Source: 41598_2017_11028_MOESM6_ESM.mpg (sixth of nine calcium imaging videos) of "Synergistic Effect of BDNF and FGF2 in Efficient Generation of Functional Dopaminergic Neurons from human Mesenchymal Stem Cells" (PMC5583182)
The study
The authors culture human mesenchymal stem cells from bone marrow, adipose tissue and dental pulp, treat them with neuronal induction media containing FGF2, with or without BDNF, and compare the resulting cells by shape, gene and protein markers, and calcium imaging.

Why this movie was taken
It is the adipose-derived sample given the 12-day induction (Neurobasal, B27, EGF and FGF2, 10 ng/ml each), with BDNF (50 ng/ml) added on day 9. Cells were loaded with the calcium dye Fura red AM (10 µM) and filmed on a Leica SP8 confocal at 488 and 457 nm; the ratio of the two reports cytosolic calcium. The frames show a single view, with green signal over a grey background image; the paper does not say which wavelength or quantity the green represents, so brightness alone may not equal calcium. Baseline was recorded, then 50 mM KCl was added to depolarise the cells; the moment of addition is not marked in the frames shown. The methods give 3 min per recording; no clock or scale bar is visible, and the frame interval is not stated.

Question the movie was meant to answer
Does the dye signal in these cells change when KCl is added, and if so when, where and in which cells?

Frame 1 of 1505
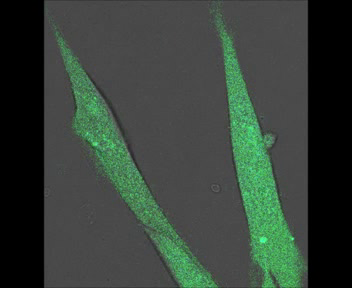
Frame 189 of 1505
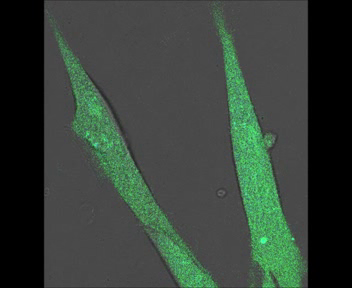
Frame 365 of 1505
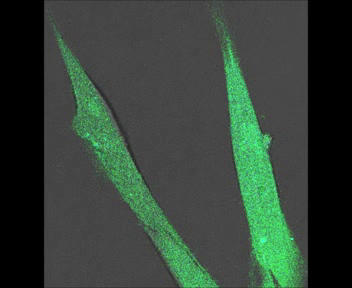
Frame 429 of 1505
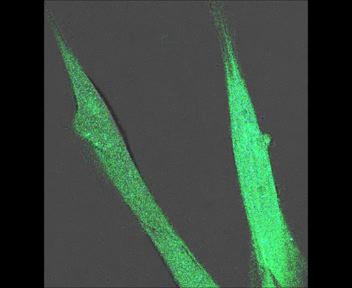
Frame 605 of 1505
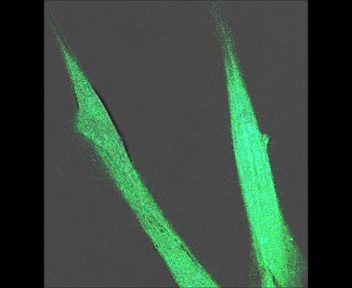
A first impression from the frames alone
The attached body shrinks early and stays small, possibly acting as a built-in osmometer. The body is round and pale through the baseline. It is compact and irregular by frame 344-365, while the right cell is still rising and before the left cell visibly narrows, and it does not swell back by frame 1505. The notes treat it only as part of the right cell's shape change. Inference: if it is a bleb or membrane-bound vesicle with little cortical actomyosin, fast collapse points to a rise in bath osmolarity from uncompensated KCl. That would support water loss as part of the brightening, and would show that the new solution had reached the cells by about frame 344. It could instead be a bleb pulled in by cortical contraction, or debris pushed or turned by the flow.

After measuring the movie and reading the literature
Attached lobe flattens early; cause untested
Soon after solution is added, the one small lobe on a cell's side flattens toward the cell and stays flat, but it flattens mainly in one direction and no test here separates water loss from pulling, pushing or rolling.

What decides the cause is missing: there is no iso-osmotic KCl, no sucrose control, no z-stack and no contraction block. What follows is one body in one movie, with two partly comparable bodies elsewhere.

The first reader saw a real change. A round, pale, dye-containing lobe on the right cell becomes low and irregular and remains so to the end. Its outer rim, tracked in transmitted light, sits at 7.7 ± 0.24 px through baseline, crosses threshold at frame 319, is halfway by 358 and settles near 1.0. The adjacent cell edge moves only 1.3-1.8 px, with onset after 400, and the left cell narrows measurably from 454. The stated order therefore holds. Dimming from about 292, stripes at 298-310 and right-cell brightening from 301 already suggest that solution arrived near frame 300, so the lobe adds little as a timing marker.

The osmometer reading is not supported, though not excluded. The collapse is mainly along the axis pointing at the cell; half-maximum length along the cell does not fall. Taken as even shrinkage, the late area implies more water loss than 50 mM of extra KCl could cause (inference). Against my reading, the early area is near what such a step could give, the fixed-threshold length falls late, and a tethered sac need not shrink evenly. The Methods do not say how KCl was prepared or mixed, so the sign of any osmotic step is unknown.

I prefer a lobe drawn onto the flank as the cell responds, at about 40%. Its green signal rises 1.63-fold against 1.64-fold for the cell, which suggests, but does not prove, shared cytosol. Contraction is inferred, and the lobe moves before the adjacent edge recedes, which counts against a simple cell-wide contraction. Flow, rolling or local focus change is nearly as likely: loose debris is swept away, the rim is already drifting during the disturbance, and a speck in the right cell fades over 322-430 while an off-cell dot persists.

In 2 of 5 movies opened, an attached body could be measured, and 2 of 2 lost width, unevenly. In MOESM7 this began about 70 frames after flow, with contrast inverting and dye lost; in MOESM5 tracking is uncertain after the view shifts. One dye-poor free body in MOESM5 kept its area.

Fig. 6 plots ratio traces only, and keyword searches of text and supplement found no lobes or osmolarity. Bleb retraction is well known. The finding is real, small and ordinary in kind.

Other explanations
1. Push, rolling or local focus change from adding solution, about 30%. FOR: the rim is drifting by 286-315, during dimming and stripes; loose debris is swept away by 316; the right-cell speck fades over 322-430. AGAINST: the outline keeps moving to about 460, after stripes end; the off-cell dot persists.
2. Osmotic water loss, about 25%. FOR: early, sustained, and similar direction in 2 of 2 measurable bodies elsewhere; the early area alone (188/242 at frame 367, isotropic volume about 0.69) is close to the roughly 0.75 ideal for +100 mOsm on 290 (inference); mean brightness rises as the area falls. AGAINST: mainly one-axis collapse; late area implies volume about 0.44, too much for +100 mOsm, though 140/242 is itself an upper-limit shrinkage; MOESM7 body holds size for about 70 frames after flow. An attached or tethered sac need not shrink evenly, so anisotropy weakens but does not exclude this. The Methods give '50 mM KCl solution' after HBSS washes, so even the sign of the osmotic step is unknown.
3. Display or compression artefact, about 5%: the outline moves in transmitted light as well as green, nearby edges do not move with it, and the change persists over 1,000 frames.

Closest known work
Nearest opened: PMC4395349 (passages), blebs in HeLa cells given cryoprotectants. Same: solution change, then bleb retraction attributed to contractile cortex; it also notes apoptotic blebs leaving small irregular remnants. Differs: there hyperosmotic stress forms blebs first; no KCl or calcium dye.
PMC4632591 (opened in passages): model of bleb retraction over 1-2 min by cortex with membrane shrinkage. Differs: theory only.
PMC7817837 (abstract opening only): calcium falls in retracting blebs. Here the body brightens while flattening, but green is not established as calcium.
PMC10380586 (abstract opening only): hyperosmotic shrinkage and calcium measured separately in corneal cells.
What is left as new: only that one pre-existing lobe on an induced MSC flattens just after KCl addition.

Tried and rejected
Green-only area was noisy and merged with the cell edge, so transmitted-light rim tracking was added; the weaker green-area fall is still reported. The half-maximum green edge of the reference flank is biased by brightening and was replaced by the transmitted rim. Left-cell patches in a check moved relative to the cell and were not used. In MOESM5 the second-axis tracker fails after about 700 (it reads 18-22 px as the cell edge retreats), and the free-body outline tracker is unreliable (baseline SD 2.9), so only its area is quoted. Later stripe-detector hits in MOESM5, MOESM9 and MOESM3 were not used as addition times. Conservation of dye in the body could not be tested: optical thickness is unknown and the region contains some cell. Blue/green in the body region rises from 0.21-0.27 to 0.29-0.34, but the channel meanings are unknown, so it was not read as calcium.

